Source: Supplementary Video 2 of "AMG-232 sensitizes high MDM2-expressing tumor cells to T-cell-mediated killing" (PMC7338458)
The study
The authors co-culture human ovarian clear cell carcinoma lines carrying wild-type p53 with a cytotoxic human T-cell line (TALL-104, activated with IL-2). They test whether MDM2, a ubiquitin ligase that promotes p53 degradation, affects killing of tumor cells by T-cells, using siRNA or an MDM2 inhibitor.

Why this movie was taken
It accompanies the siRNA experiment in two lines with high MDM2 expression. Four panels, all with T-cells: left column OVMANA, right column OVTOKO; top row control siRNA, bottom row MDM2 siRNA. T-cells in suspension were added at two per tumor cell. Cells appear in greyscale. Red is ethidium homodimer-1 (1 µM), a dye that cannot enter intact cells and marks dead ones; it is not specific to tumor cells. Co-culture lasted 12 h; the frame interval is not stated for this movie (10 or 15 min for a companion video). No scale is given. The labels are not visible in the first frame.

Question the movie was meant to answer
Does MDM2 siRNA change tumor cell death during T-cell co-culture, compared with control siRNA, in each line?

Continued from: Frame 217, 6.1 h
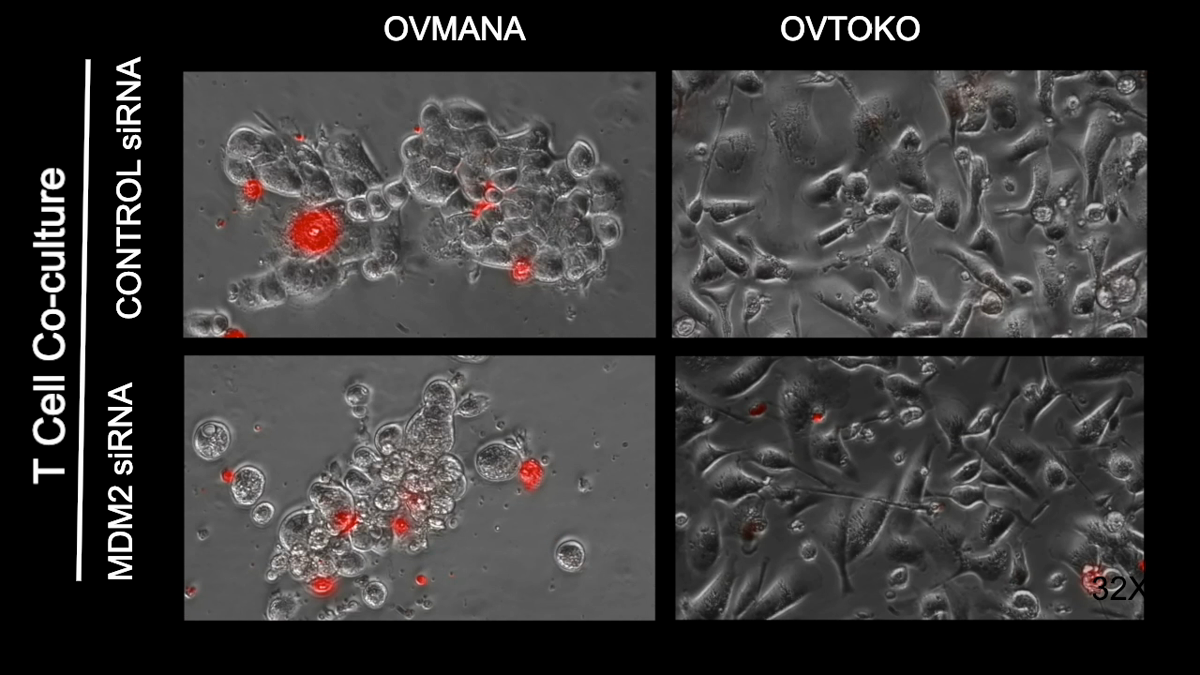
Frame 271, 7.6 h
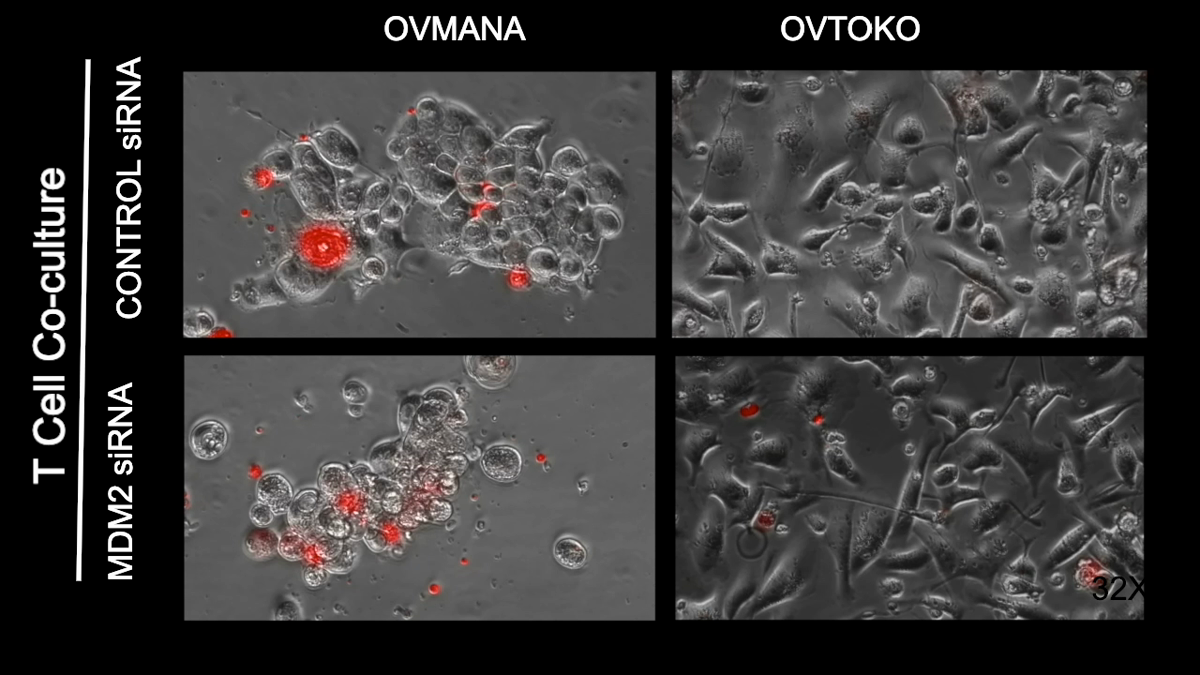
After MDM2 siRNA, membrane failure is spreading through the OVMANA island. Ethidium homodimer-1 appears from about 6.9 to 7.1 h in granular cells at its lower outer edge and strengthens by 7.6 h, while weak staining extends up the now contracted, coarsely granular upper sheet. One strongly stained cell in the sheet loses its compact outline between 7.1 and 7.4 h and leaves a weaker, patchy signal; it probably broke up or moved out of focus, because dead cells do not normally clear this dye. Granularity before gradual leakage suggests cells dying in place, probably by apoptosis with secondary membrane failure.

Slender, probably T-cell bodies move around the island's upper end, but no contact can be tied to a particular death. The large detached cell still excludes dye after the stained body leaves its side.

Control OVMANA's left island contracts and its bridge to the other island narrows near 6.7 to 7.1 h, then closes up again by 7.6 h, so the islands stay joined without comparable leakage. In MDM2-siRNA OVTOKO, the granular cell becomes clearly dye-positive as a bleb-like sphere grows beside it. In control OVTOKO, small bright, probable T-cells move over tumor cells without any staining. The difference favours knockdown, though in OVTOKO it rests on one tumor cell. MDM2 siRNA alone raised apoptosis in OVTOKO in other work (PMC5342744), so knockdown toxicity remains possible without a T-cell-free control.

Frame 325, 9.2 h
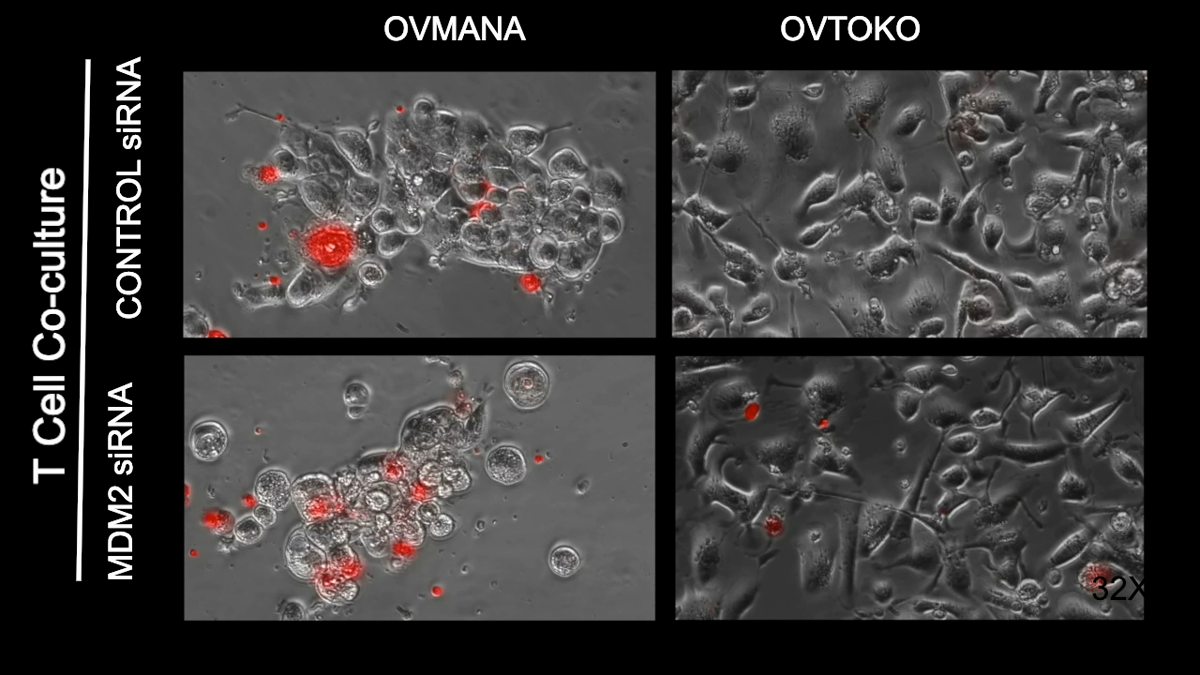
After MDM2 siRNA, OVMANA cells continue to lose membrane integrity. Weak staining across the granular sheet gives way to two compact ethidium homodimer-1 sites, one emerging around 8.7 h and the other by 8.9 h, consistent with dying cells condensing as their membranes fail. At the outer edge, a faintly stained cell separates by 8.1 h with a slender, probable T-cell beside it. Small spheres at its edge stain strongly from about 8.4 h and merge into one bright body by 9.1 h, while the cell itself stays weakly stained. They are probably blebs filling with dye, although attached dead fragments are possible. Because leakage preceded this visible contact, the T-cell may be meeting a cell already dying. A weakly stained cluster also pulls away from the island's upper end among slender bodies, while the large detached cell still excludes dye.

A large, round cell enters the knockdown field with a small stained body inside its outline. The body travels with it, so an engulfed dead cell is possible.

Control OVMANA islands draw together; the small stained body on the tail appears abruptly and shifts, so it probably drifted in. OVTOKO cells keep reshaping, without clear lasting new uptake under either siRNA; a brief diffuse patch after knockdown probably came from out-of-focus floating material. The growing difference is therefore mainly in OVMANA.

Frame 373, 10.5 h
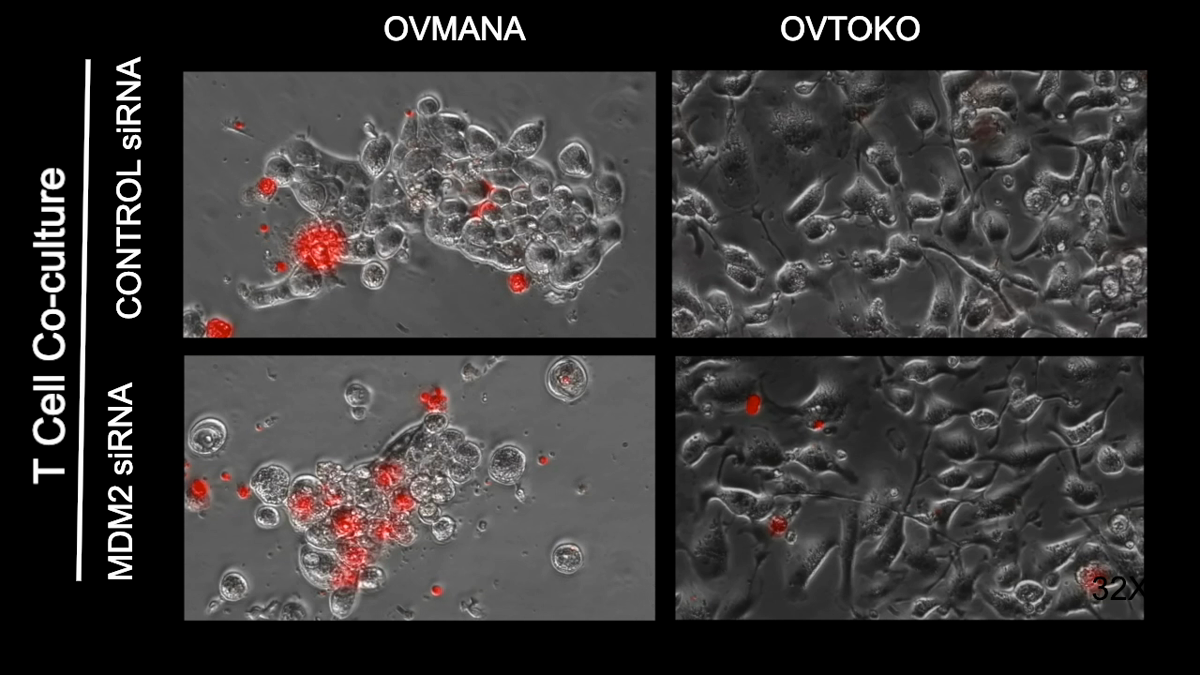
After MDM2 siRNA, death in the OVMANA island reaches its upper tip and then its granular centre. The weakly stained cluster at the tip, already lobed, takes up ethidium homodimer-1 progressively from about 9.2 to 9.9 h, fitting apoptotic fragmentation followed by membrane failure. The spread cell beside it retracts at 9.6 to 9.9 h, leaving rounded, dye-negative cells. From about 10.2 h a strong new site brightens in the island's previously weakly stained centre while the island keeps nearly the same area, so progressive leakage explains it better than crowding of cells already dead. Slender, probable T-cell bodies remain near the tip, and one attaches to the large detached cell from about 10.1 h, yet that cell still excludes dye. In other solid-tumor cells, single T-cell contacts are often sublethal and kill only when several add up (PMC8410835).

Control OVMANA changes little in dye. At the left island's upper edge a cell pulls back from its long process, whose connecting part thins until an isolated strand with a stained speck stays behind on the substrate. The lower dead body simply moves back into view. OVTOKO cells keep reshaping, but their dead sites barely change. The knockdown effect thus remains strongest in OVMANA, with T-cell dependence unproven.

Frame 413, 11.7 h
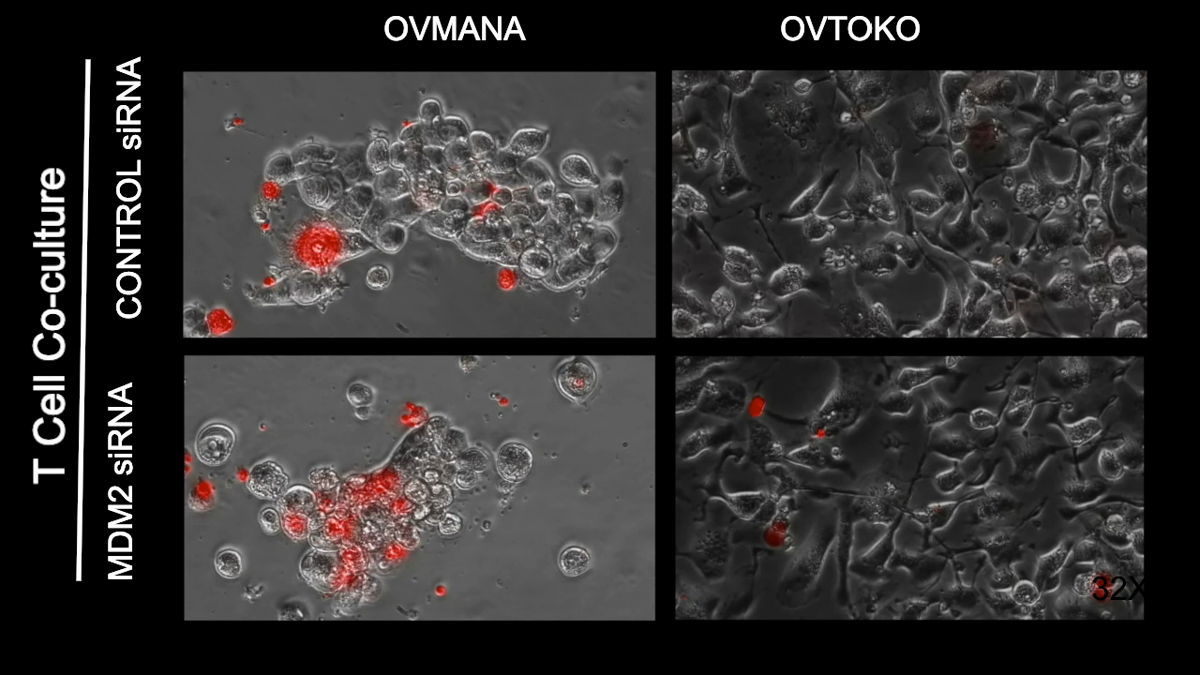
After MDM2 siRNA, membrane failure spreads from separate sites into a nearly continuous zone of the OVMANA island. Ethidium homodimer-1 extends along its upper-left part between 11.3 and 11.7 h, joining the older upper site, while a central cell turns coarsely granular but still largely excludes dye. That sequence again fits dying cells leaking progressively, although tighter packing also merges neighbouring signals. Slender, probable T-cells stay in contact with the large detached cell throughout, with several clustered by 11.0 h, yet its membrane remains intact.

Control OVMANA keeps its established dead sites, but where the two islands join, a coarsely granular patch gains faint staining that strengthens slowly to 11.7 h. It is far weaker than the established sites, so it may be a cell beginning to leak. The left island tightens, and a cell on its tail becomes ragged and bleb-like by 11.7 h without staining.

OVTOKO cells reshape under both siRNAs, some becoming granular or blebbed. In knockdown, the dead granular cell gains a large, smooth, dye-filled sphere from about 11.1 h, probably a bleb of the corpse rather than another death; other sites change little. Near the end, knockdown is clearly associated with more death in OVMANA and only slightly more in OVTOKO. p53 stabilisation could explain this, but these single fields cannot separate T-cell killing from knockdown toxicity.

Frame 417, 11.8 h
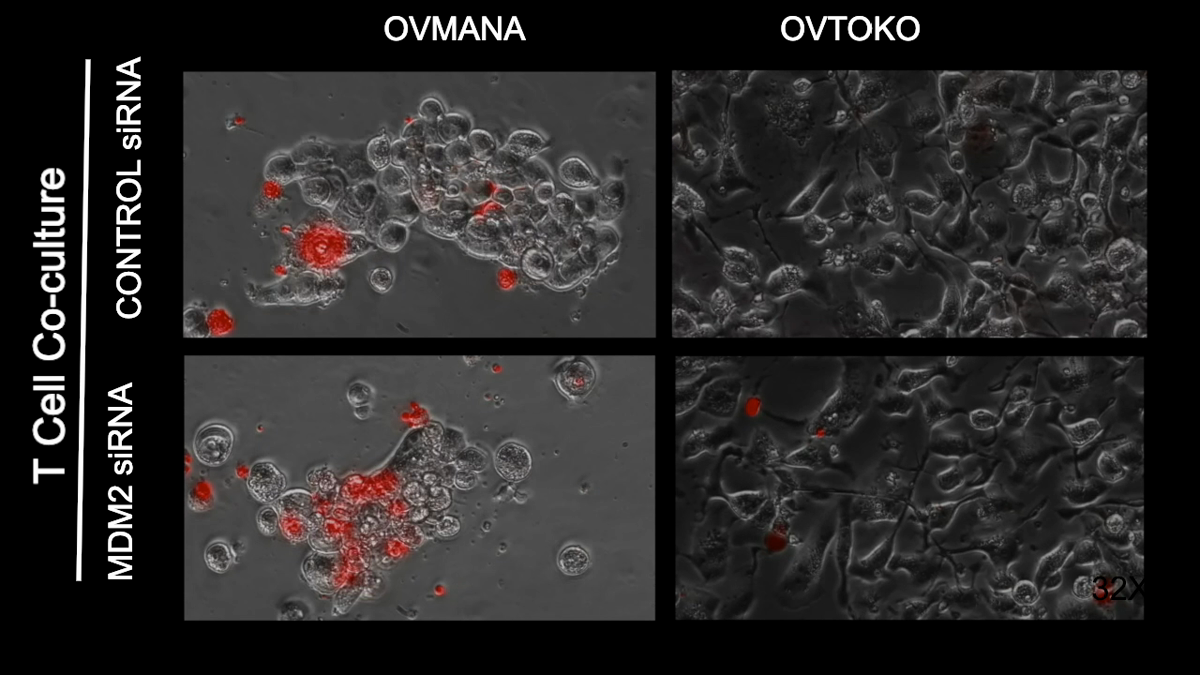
The co-culture takes another small step, with no clear new membrane failure under either siRNA. After MDM2 siRNA, the dye-positive zone of the OVMANA island persists, its stained cells shifting slightly as the island settles. A small irregular cell that had lain free nearby now touches an isolated round cell beside the island, which makes an arriving T-cell more likely than a bleb. The touched cell still excludes ethidium homodimer-1, as does the large detached cell. On the control OVMANA tail, the ragged cell becomes smoother and more compact without staining, so its blebbing was not immediately lethal. Small stained bodies there shift toward the island, as drifting or carried debris would.

OVTOKO cells keep their dead sites in both conditions; their dimmer signal follows the movie's fade-out, not recovery.

The comparison therefore stays at more death associated with knockdown, strongly in OVMANA and slightly in OVTOKO. This fits a p53-lowered death threshold, but p53 and T-cell dependence are not shown here.

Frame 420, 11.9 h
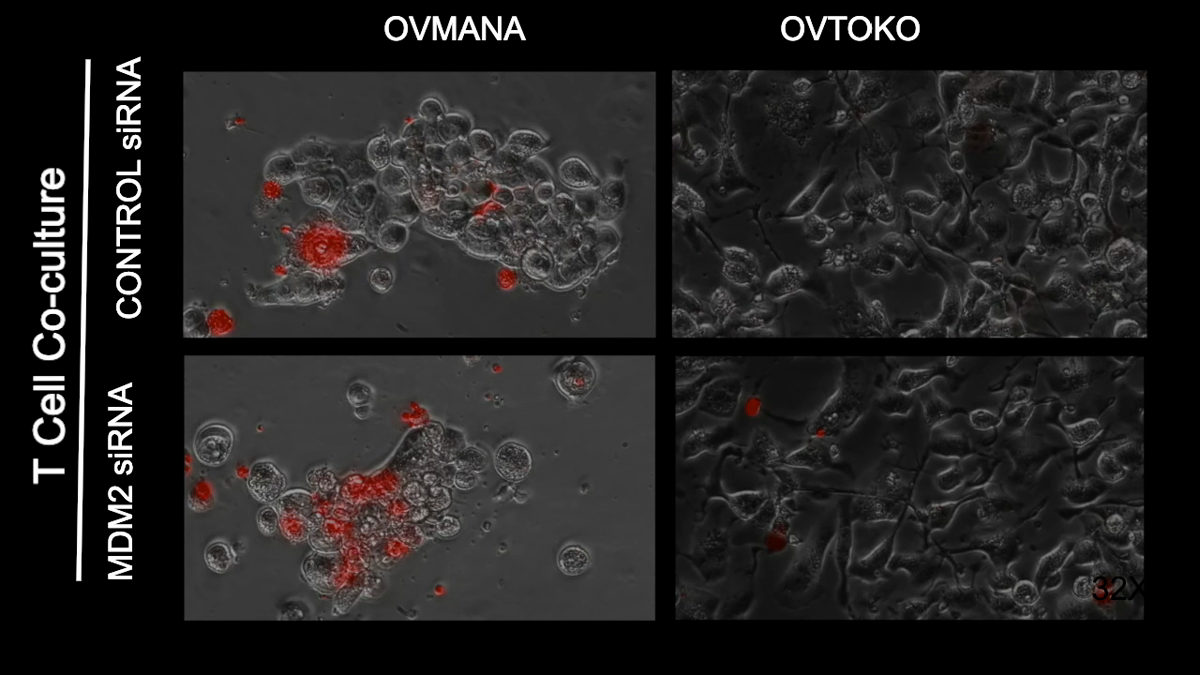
The co-culture did not visibly change: tumor cells in all four conditions keep the same outlines and contacts, and ethidium homodimer-1 marks the same dead cells. Even loose round cells and small floating bodies around the MDM2-siRNA OVMANA island stay exactly in place. Live T-cells would probably have moved, so the movie is repeating one recorded time point as it fades out. The weaker dye signal, most noticeable in OVTOKO, therefore does not mean recovery; a cell whose membrane has failed does not normally reseal and clear this dye.

This stillness cannot show that killing has stopped, or what the small cell touching the isolated OVMANA cell will do. The comparison stands: more membrane failure with MDM2 knockdown, clear in OVMANA and slight in OVTOKO, with the T-cell contribution unresolved.

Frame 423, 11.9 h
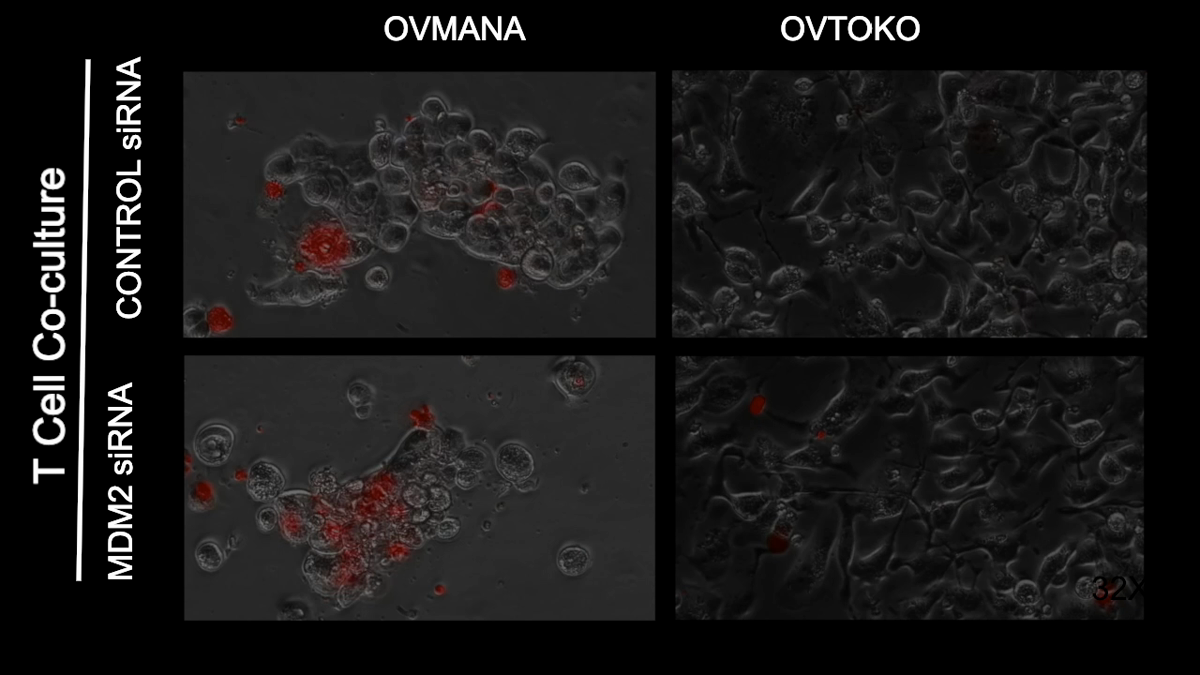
The co-culture takes one more small step, with no new membrane failure under either siRNA. After MDM2 siRNA, stained cells in the OVMANA island rearrange. The compact ethidium homodimer-1 sites in its upper part become more diffuse, and the dead cluster at the tip shifts. Dead cells do not normally clear this dye, so settling, movement out of focus and the fade-out explain the weaker signal better than recovery.

The small cell touching the isolated OVMANA cell becomes longer and more slender. Changing shape while staying attached supports a T-cell over a bleb, but the tumor cell still excludes dye. The large detached cell also remains unstained, with slender, probable T-cells at its lower side.

Beside the control island's large dead site, small stained bodies shift, probably as loose debris. OVTOKO shows only slight displacement of dead bodies. The comparison still favours more death with knockdown, mainly in OVMANA.

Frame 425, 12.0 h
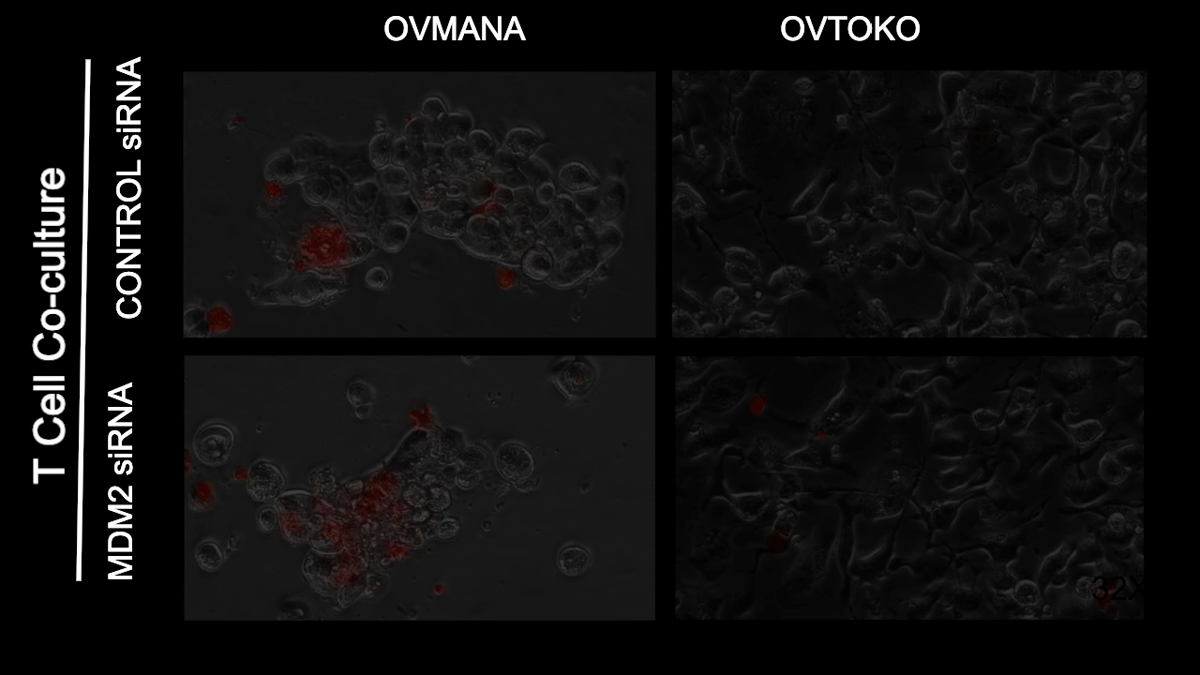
The co-culture did not visibly change. Tumor cells in all four conditions keep their outlines and contacts, and no cell newly takes up ethidium homodimer-1 or fragments. Even the slender, probable T-cell beside the isolated MDM2-siRNA OVMANA cell holds its shape and position, while that cell and the large detached one remain unstained. Dye signal and cell contrast fade together, so the dimming is the movie's fade-out rather than dye loss or recovery.

The movie therefore ends with dye-positive cells through much of the knockdown OVMANA island, against a few largely separate sites in the cohesive control islands, and only a slight excess in knockdown OVTOKO. Death within the island is probably mostly tumor-cell death, but some loose stained bodies could be dead T-cells, because the dye marks both. Lower MDM2 may have let p53 bring tumor cells closer to apoptosis, but p53 was not visualised, and without T-cell-free wells the T-cells' contribution remains unproven.

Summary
T-cells added in suspension share each field with adherent tumor cells, and ethidium homodimer-1 enters a cell only once its membrane has failed, so it reports late death rather than attack. At 0.2 h most tumor cells exclude it, although each OVMANA condition already has dead sites and the MDM2-siRNA island is looser.

After MDM2 siRNA, a stained patch emerges in the OVMANA island from about 2.1 h. Granular cells then leak progressively from about 5.3 h, the upper tip fills at 9.2–9.9 h, the centre brightens from 10.2 h, and by 11.7 h stained cells form a nearly continuous zone. Control OVMANA cells stay cohesive. Two control deaths are captured, at 4.1–4.3 h and 5.5–5.6 h, an early site between packed cells strengthens by 1.4 h, and a dead cell moves to its island's border; some small bodies drift in.

OVTOKO cells reshape under both siRNAs with little leakage. After knockdown one tumor cell clearly stains from 5.7 h, and one small motile body, probably a T-cell, also dies. Dimming at 12.0 h is fade-out, not recovery.

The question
The movie answers partly. In OVMANA, MDM2 siRNA is associated with clearly more death: the strongly stained area grows about sixfold between 0.2 and 11.7 h, but by only about a third in control, and both began with dead cells. In OVTOKO the excess is slight, resting mainly on one tumor cell, and knockdown also began with more stained spots.

The movie does not show that T-cells caused the difference. Probable T-cells sat on the OVTOKO cell that died, the best candidate for a lethal contact, but other contacted cells survived. No T-cell-free wells are shown, MDM2 siRNA alone raised apoptosis in OVTOKO in other work (PMC5342744), the dye marks dead T-cells too, and each condition is one field. p53 was not visualised.

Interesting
Death in knockdown OVMANA is clustered. The crowded island leaks while large, isolated cells exclude dye at 11.7 h, although slender, probable T-cells touch at least two of them repeatedly. Sublethal contacts that must add up (PMC8410835), dying neighbours or uneven knockdown could explain this. The pattern is clear, the cause a guess. Tracking labelled T-cells and single-cell MDM2 and p53 levels, with T-cell-free wells, would test it.

OVTOKO cells change from spread spindles at 0.2 h to more rounded or branched, granular forms by 11.7 h under both siRNAs, mostly without staining. This could be sublethal injury or a response to T-cell cytokines such as interferon-γ, but culture stress is equally possible. I am sure of the reshaping, not its cause. T-cell-conditioned medium, cytokine blockade and a caspase reporter would help.

One large round cell that enters the knockdown OVMANA field near 7.6 h holds a small stained body that travels with it to the end, while most of the cell excludes dye. An engulfed dead cell or T-cell, or its own damaged nucleus, is more likely than passing debris, but a fragment stuck on top is possible; confidence is moderate. Confocal sections with separately labelled T-cells and tumor cells would decide.

